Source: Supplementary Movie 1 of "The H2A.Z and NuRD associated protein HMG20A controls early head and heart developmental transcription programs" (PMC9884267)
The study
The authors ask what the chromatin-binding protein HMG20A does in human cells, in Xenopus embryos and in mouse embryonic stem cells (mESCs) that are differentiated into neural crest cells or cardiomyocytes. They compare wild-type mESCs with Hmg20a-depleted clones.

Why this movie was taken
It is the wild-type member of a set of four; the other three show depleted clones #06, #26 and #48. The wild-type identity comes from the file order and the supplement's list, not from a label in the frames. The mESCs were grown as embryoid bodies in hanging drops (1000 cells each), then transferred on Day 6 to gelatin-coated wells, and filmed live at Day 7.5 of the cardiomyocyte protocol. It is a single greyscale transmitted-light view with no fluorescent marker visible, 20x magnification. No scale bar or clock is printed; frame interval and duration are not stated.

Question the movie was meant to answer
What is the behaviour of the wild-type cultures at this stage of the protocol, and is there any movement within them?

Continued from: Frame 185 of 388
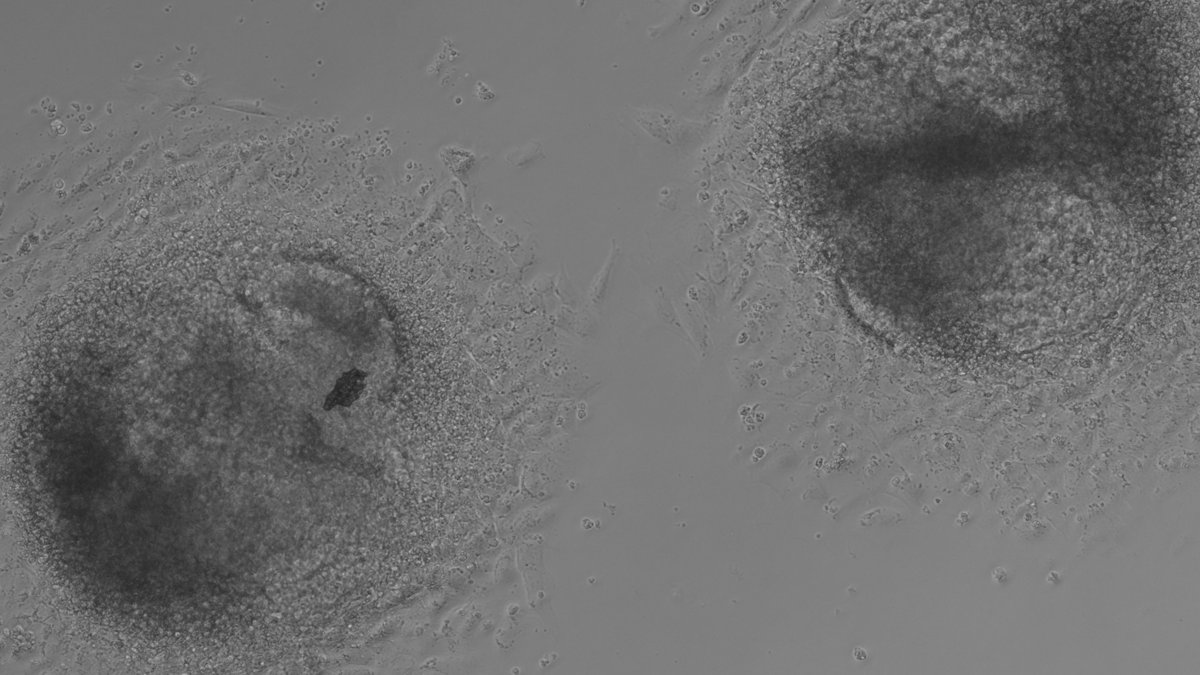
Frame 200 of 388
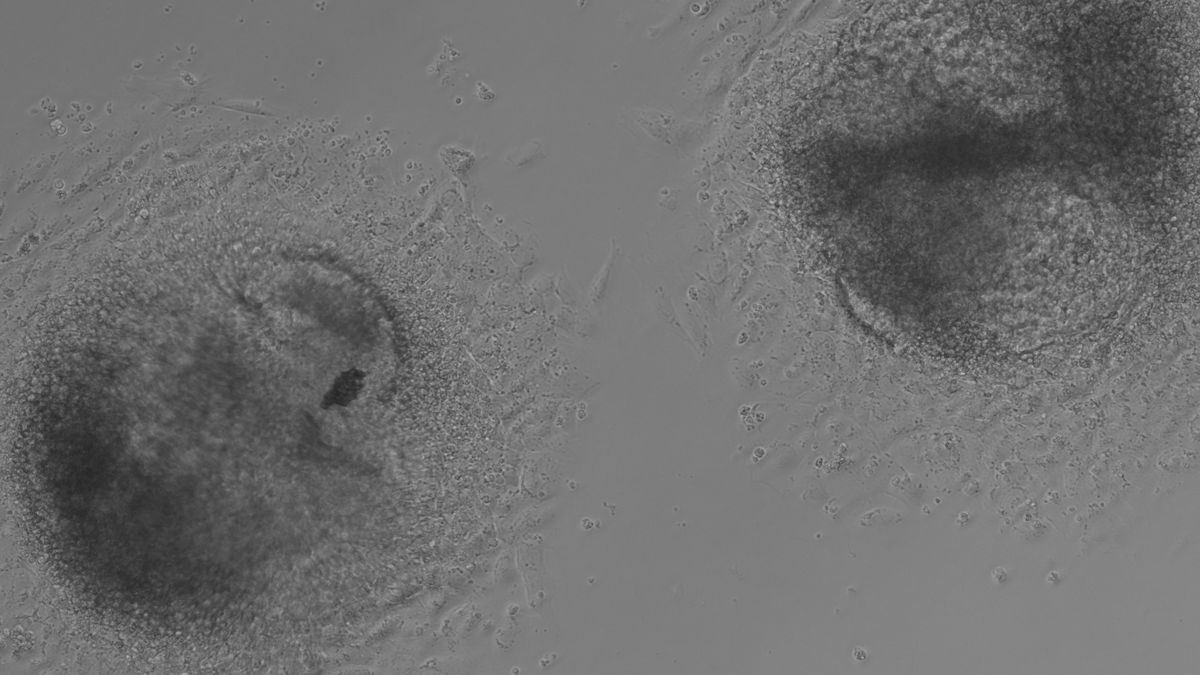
The first embryoid body contracts again while the second rests, so the two cores are not contracting together here. The first body's core is crisp through frame 194, then smeared at 195 and still smeared at 200. Its cells are displaced inward from opposite flanks toward the middle of the core, including a fan gathered at the notch beside the paler lobe, and the dark clump shifts inward by a hair while the outer skirt stays sharp. Coupled cardiomyocytes probably shorten together and drag passive neighbours. The smear is one held picture, so its duration is unreadable.

The first body's movements have begun near frames 31, 72, 112, 156 and 195, about 41 frames apart, which fits a pacemaker of its own. The second body, at about 45 frames, should next move near frame 208. If it does, delayed coupling and two similar independent rhythms would still both be possible, but a longer lag than the seven frames last time would favour the second.

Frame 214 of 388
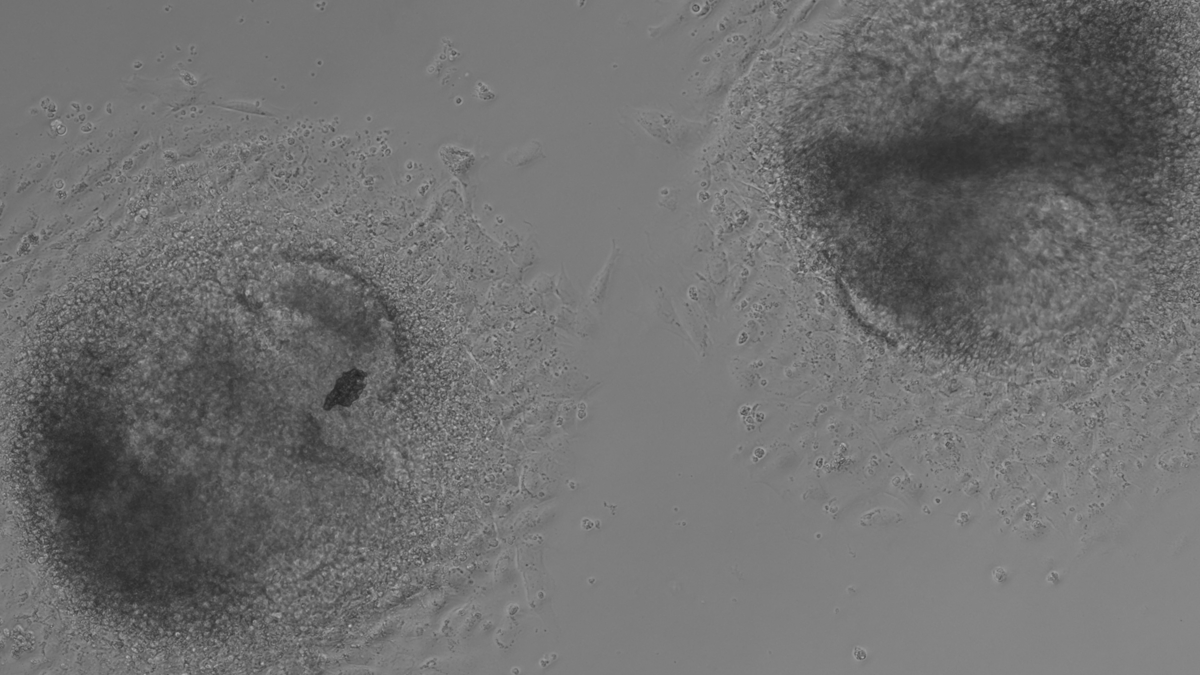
The second embryoid body contracts for a fifth time, just as the first finishes relaxing. Its dome and the tissue around it are crisp through frame 208, then streaked and drawn strongly inward from 209 to 214, while the outer skirt stays sharp. The same region is pulled toward the same place each time, which suggests a stable group of coupled cardiomyocytes, fired by pacemaker-like cells and dragging passive neighbours. In the first body the core is still slightly soft and drawn in from frame 203 to 208 and is crisp and nearly back by 209, its clump having returned slightly outward as elastic recoil would carry it.

The second body now follows the first by about 14 frames, against seven near frame 160 and almost none at the three earlier pairs. A fixed conduction delay across the gap cannot lengthen like this, so separate pacemakers with slightly different periods are favoured, although held pictures blur each lag by several frames.

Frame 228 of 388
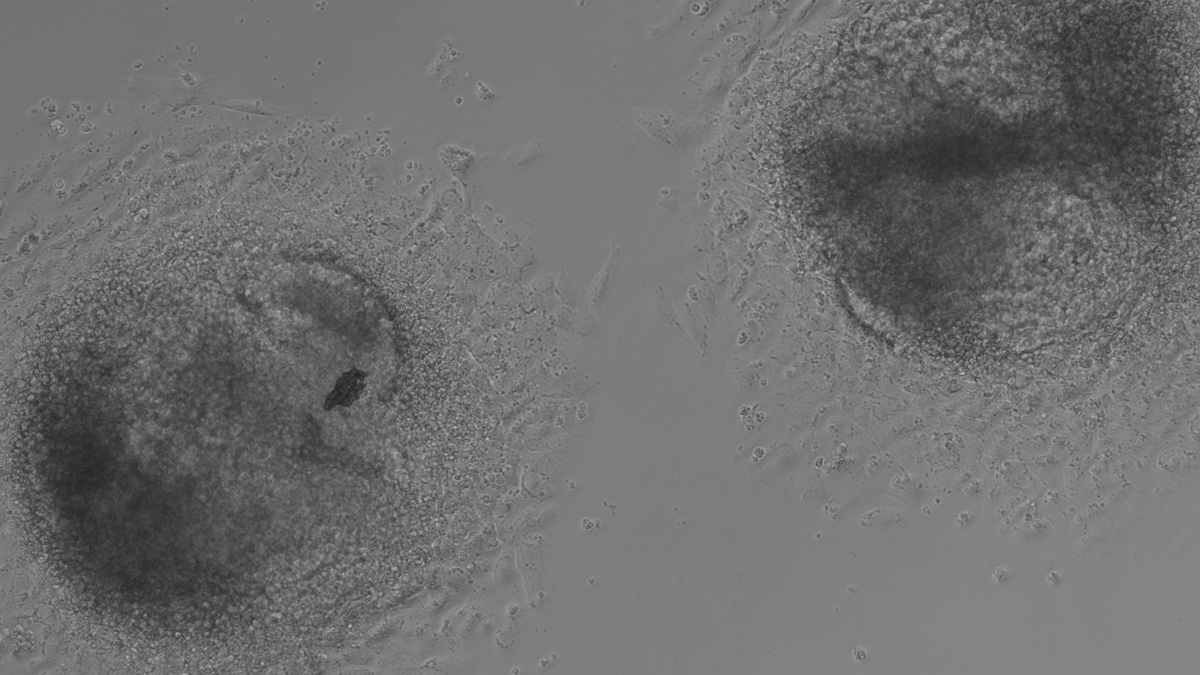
The second embryoid body relaxes from its fifth contraction and comes back to its resting arrangement. The cells around the dome are streaked and drawn inward at frame 214, softer and partly returned from 217 to 222, and crisp and almost fully back from 223 to 228. The tissue has now been drawn in from this arrangement and released to it five times, so it is probably rest, with calcium low and sarcomeres released. Coupled cardiomyocytes would be clearing calcium, while stretched neighbours and the gelatin-anchored skirt pull the dome back. The partly returned picture between the two extremes fits a recoil slower than the pull.

The first body has nothing but a trace of its own recoil left and then stays still, its clump in place, so the second completes its cycle without visibly triggering it. That fits separate pacemakers, though delayed coupling is not excluded.

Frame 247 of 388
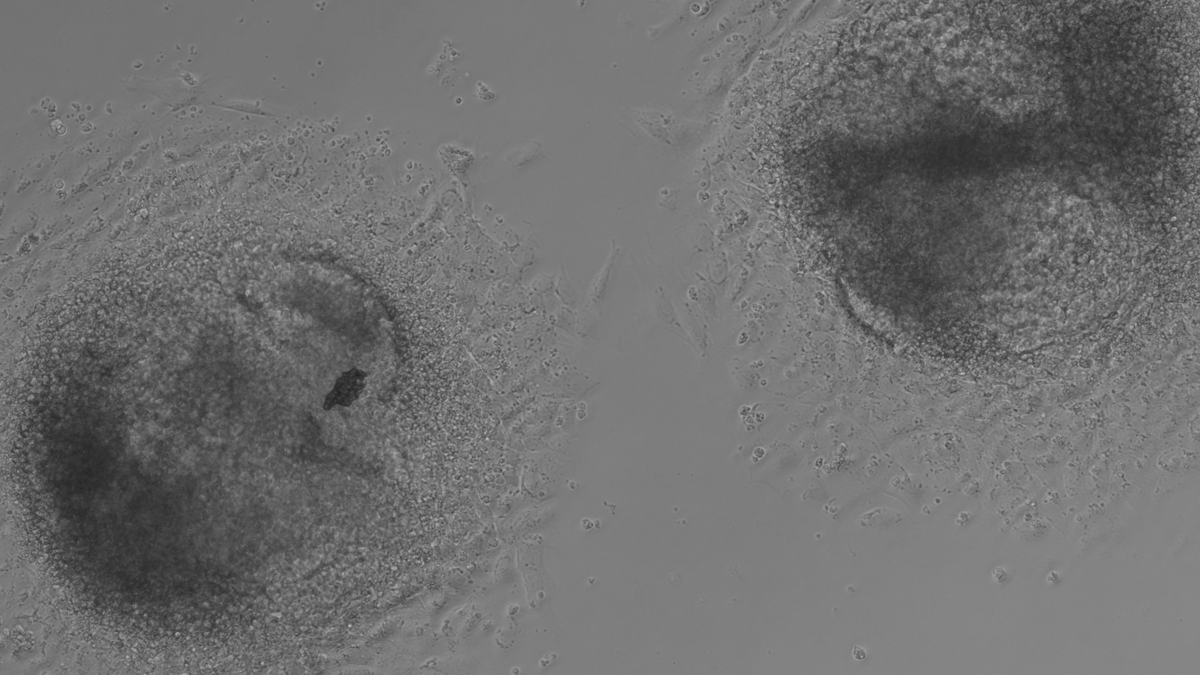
The first embryoid body makes another brief contraction and comes almost all the way back. Its core softens slightly from frame 230 to 238 without clearly shifting, is streaked and drawn inward from 239 to 243, and is crisp and nearly back in place from 244. The streaks lie on opposite flanks, as they did near frame 195, and the dark clump is carried inward and then back to within a hair of its start. Coupled cardiomyocytes probably shortened as calcium rose, then relaxed as it was cleared, with stretched neighbours helping to pull the tissue back. The early softening probably catches the first moment of shortening at the end of one exposure.

Movements beginning near frames 31, 72, 112, 156, 195 and now between 230 and 239 are fairly evenly spaced, as expected from pacemaker-like cells, but held pictures still prevent a true rate. The second body stays at rest through frame 247, so the two bodies are again not contracting together; a delayed response could still follow.

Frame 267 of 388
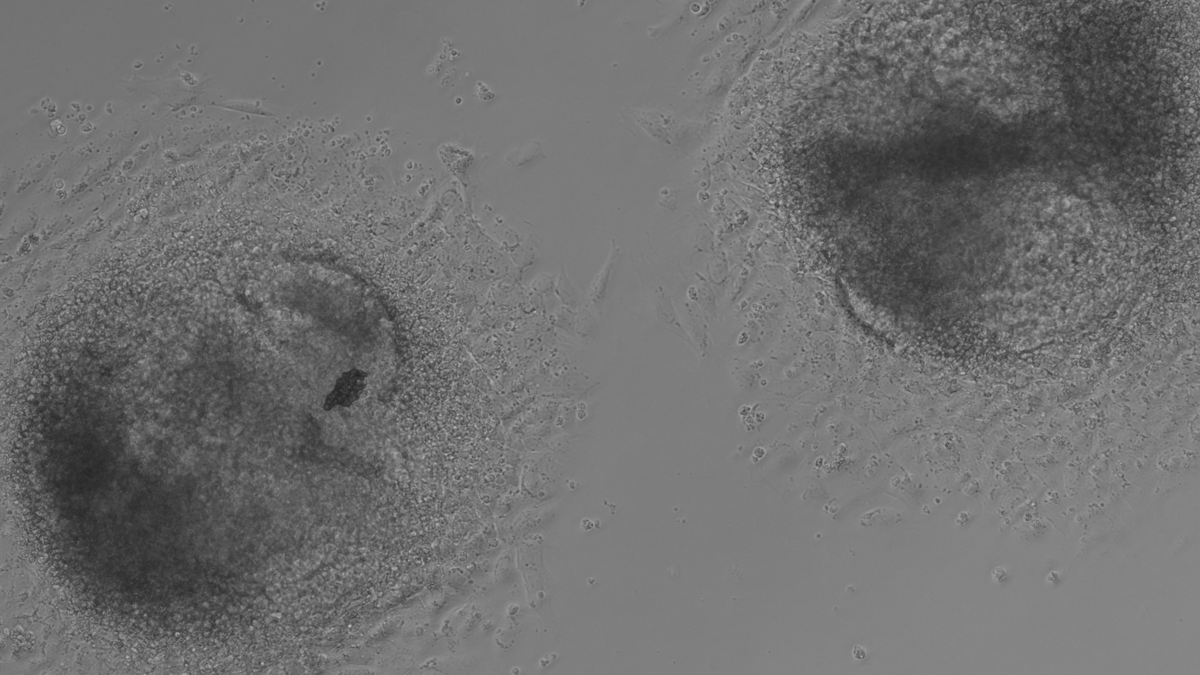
The second embryoid body contracts for a sixth time and is most of the way back by the end of the interval, which further supports twitch and release by one stable contractile region. Its cells are crisp at frame 250, slightly soft from 251 to 256, streaked and drawn strongly inward from 257 to 263, then crisp again from 264 but still a little short of their resting positions. The dense tissue beside the dome is dragged along while the outer skirt stays sharp. Coupled cardiomyocytes probably shortened on a calcium rise, and the stretched neighbours helped pull the dome back as calcium was cleared.

The first body only completes its own recoil and then stays still. It last began 15 to 20 frames before the second. That lag was about 14 frames at the preceding pair, seven near frame 160 and almost nothing before that. Two pacemakers with periods near 41 and 45 frames would drift apart in this way. Delayed coupling would need a delay that keeps growing, so it looks less likely, though held pictures blur the timing.

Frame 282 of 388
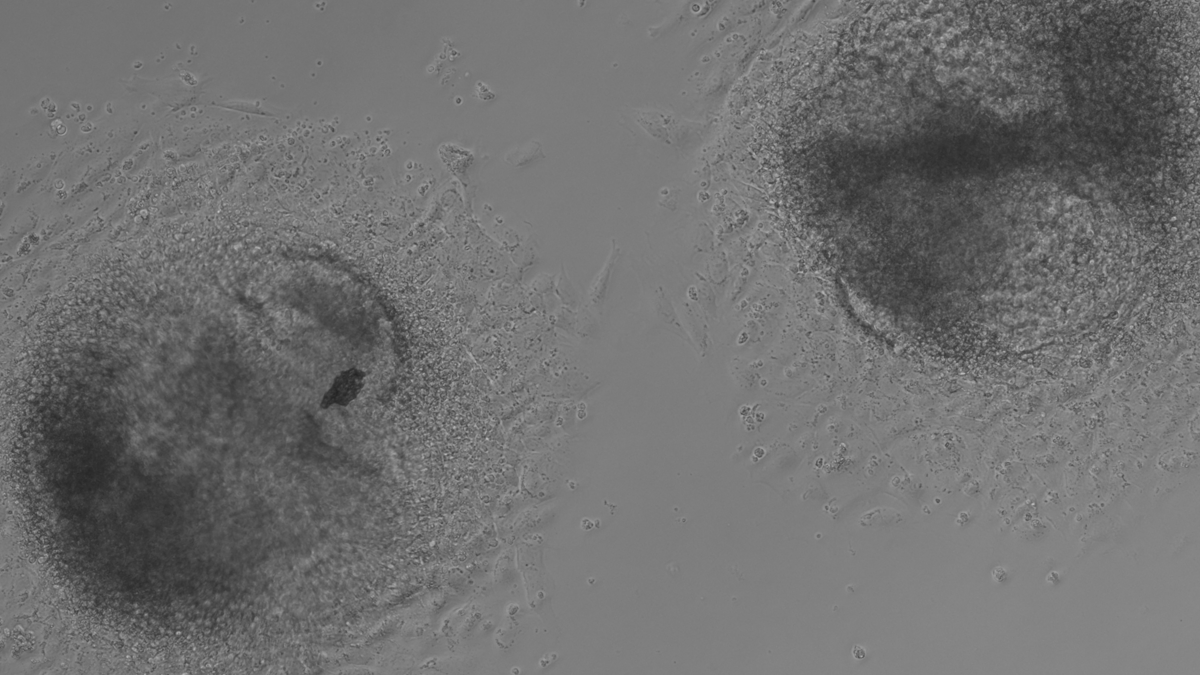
The first embryoid body contracts again, just after the second has finished relaxing. The second body eases through the last part of its recoil until about frame 276 and then rests. The first body's core softens at frame 273, is streaked and drawn inward at 277 and is still so at 282, again from opposite flanks, while the dark clump shifts slightly inward and the outer skirt stays sharp. The same cardiomyocyte network probably fires each time, calcium-driven shortening dragging the surrounding non-contractile cells. The tissue is displaced toward the centre of the core and has not yet settled, so this picture shows mainly the shortened state.

This body's movements have begun near frames 31, 72, 112, 156, 195, 235 and 275, about 41 frames apart, against about 45 in the second. The lag between the bodies has grown at nearly every pair, as two independent pacemakers drifting apart would produce. If so, the second body should next move near frame 300, with a longer lag still, although held pictures make this only a rough test.

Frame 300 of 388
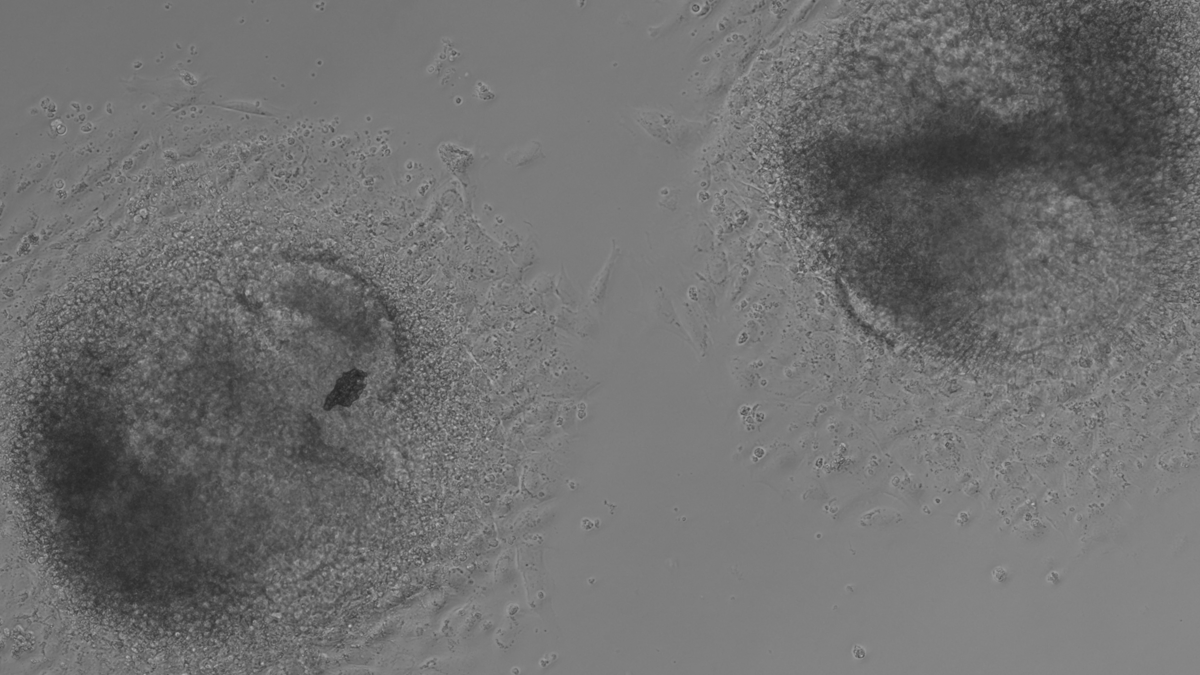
The second embryoid body begins a seventh movement, about when its own rhythm predicted, after the first has completed its contraction and recoil. The second body's cells are crisp through frame 299 and streaked around the dome at 300, with the dense neighbouring tissue smeared too and the skirt still sharp; on average they have hardly shifted yet, so this is probably early shortening. The first body's core is drawn in until 285, crisp but slightly short of rest from 286 to 290, and then nearly still, its clump drifting back outward as passive recoil would carry it.

The second body now follows by roughly 23 to 27 frames, from about seven near frame 160 and almost nothing in the first three pairs, where it may once have led. A fixed conduction delay across the gap should not lengthen this way or reverse, so separate pacemakers, each depolarising its own coupled cardiomyocytes at a slightly different period, are the likelier explanation. A weak coupling too feeble to lock the two rhythms remains possible, and held pictures still blur the timing.

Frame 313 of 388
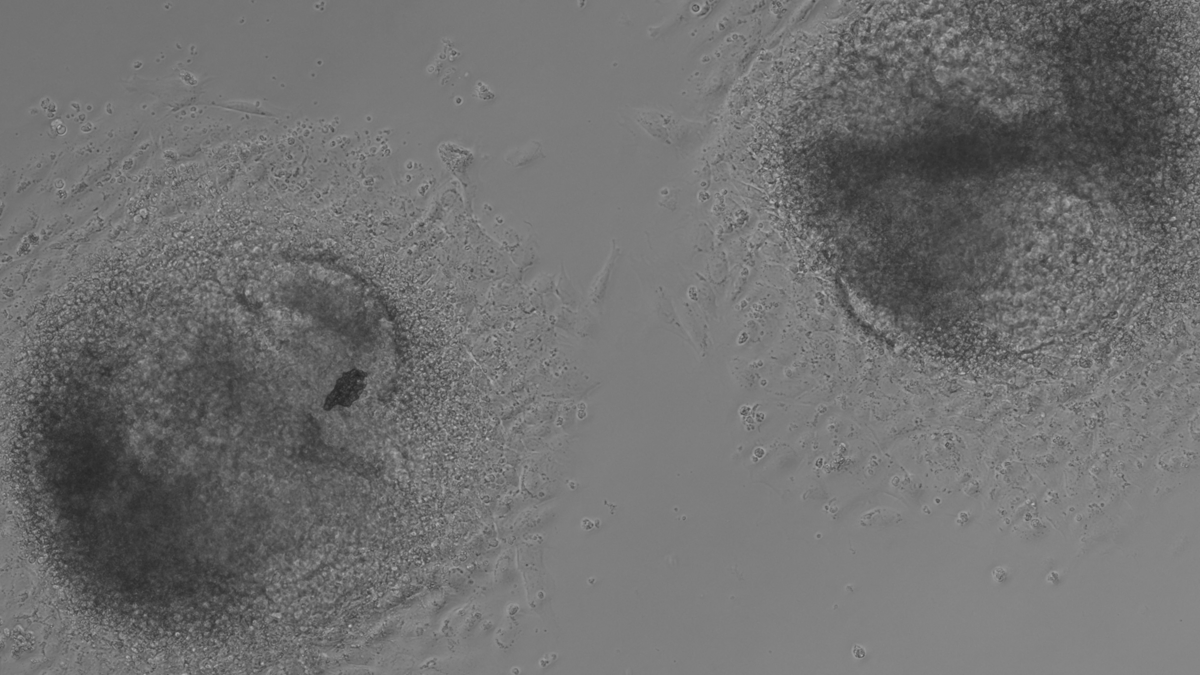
The second embryoid body completes its seventh contraction and is most of the way back to rest. The streaks come in two steps: from frame 300 to 305 they are shorter and the cells, on average, are hardly displaced; from 306 to 312 they are longer and the whole dome region is drawn inward; by 313 the cells are crisp again and nearly returned. The fourth movement showed the same order near frames 163 and 167. The first step probably catches the start of shortening and the second the shortened tissue beginning to recoil, as cardiomyocytes take up calcium, clear it and let stretched neighbours pull back. Each step is one held picture, so neither speed nor duration can be measured.

The first body stays still, its clump in place, so the second body's movement has not visibly triggered it. Its own spacing of about 41 frames would predict its next movement near frame 317.

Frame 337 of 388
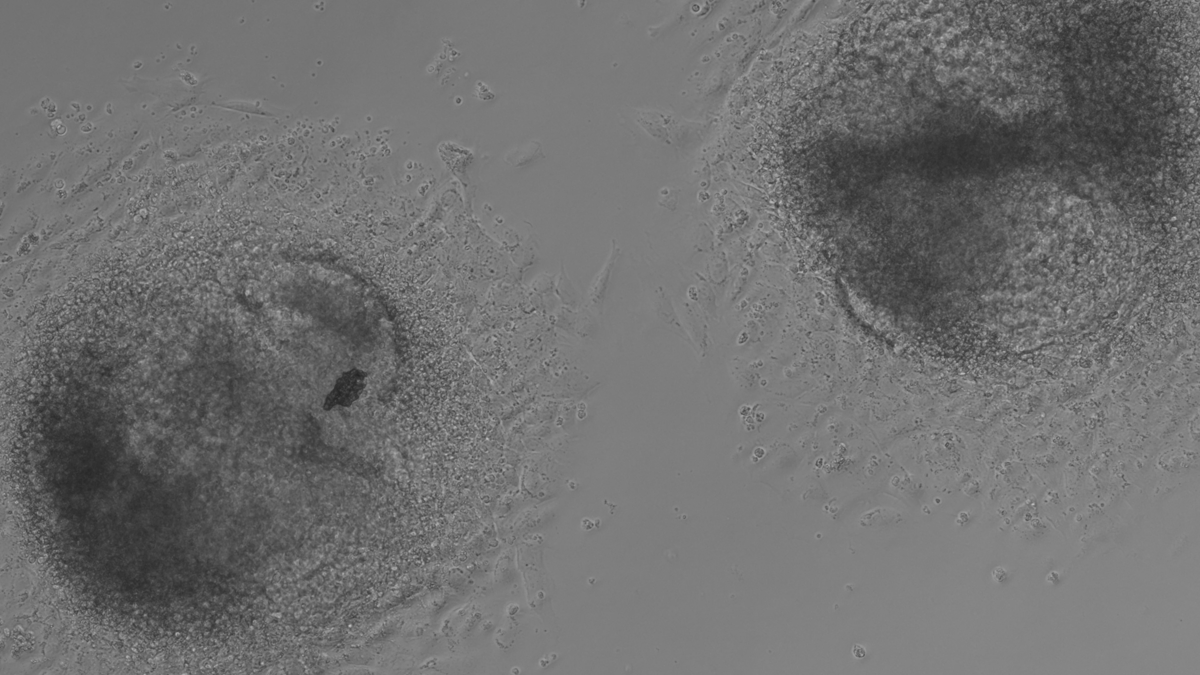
The first embryoid body contracts again close to when its own rhythm predicted, while the second ends its recoil and rests. The first body's core cells are crisp through frame 319, streaked and drawn inward from 320 to 326, partly returned from 327 to 332 and almost back in place from 333. The streaks again lie mainly on opposite flanks, and the dark clump shifts slightly toward the core's interior and then back, as a passive load on a shortening and releasing tissue would. A pacemaker-like group of cells probably reached threshold, and calcium-driven shortening of coupled cardiomyocytes then dragged the rest of the core.

This movement came about 43 to 47 frames after the last, a little longer than the average of 41 but within the blur set by held pictures. That regularity supports a pacemaker within this body. The second body's last trace of recoil is gone by about frame 327, and it stays at rest through 337; its own spacing would place its next movement near frame 345.

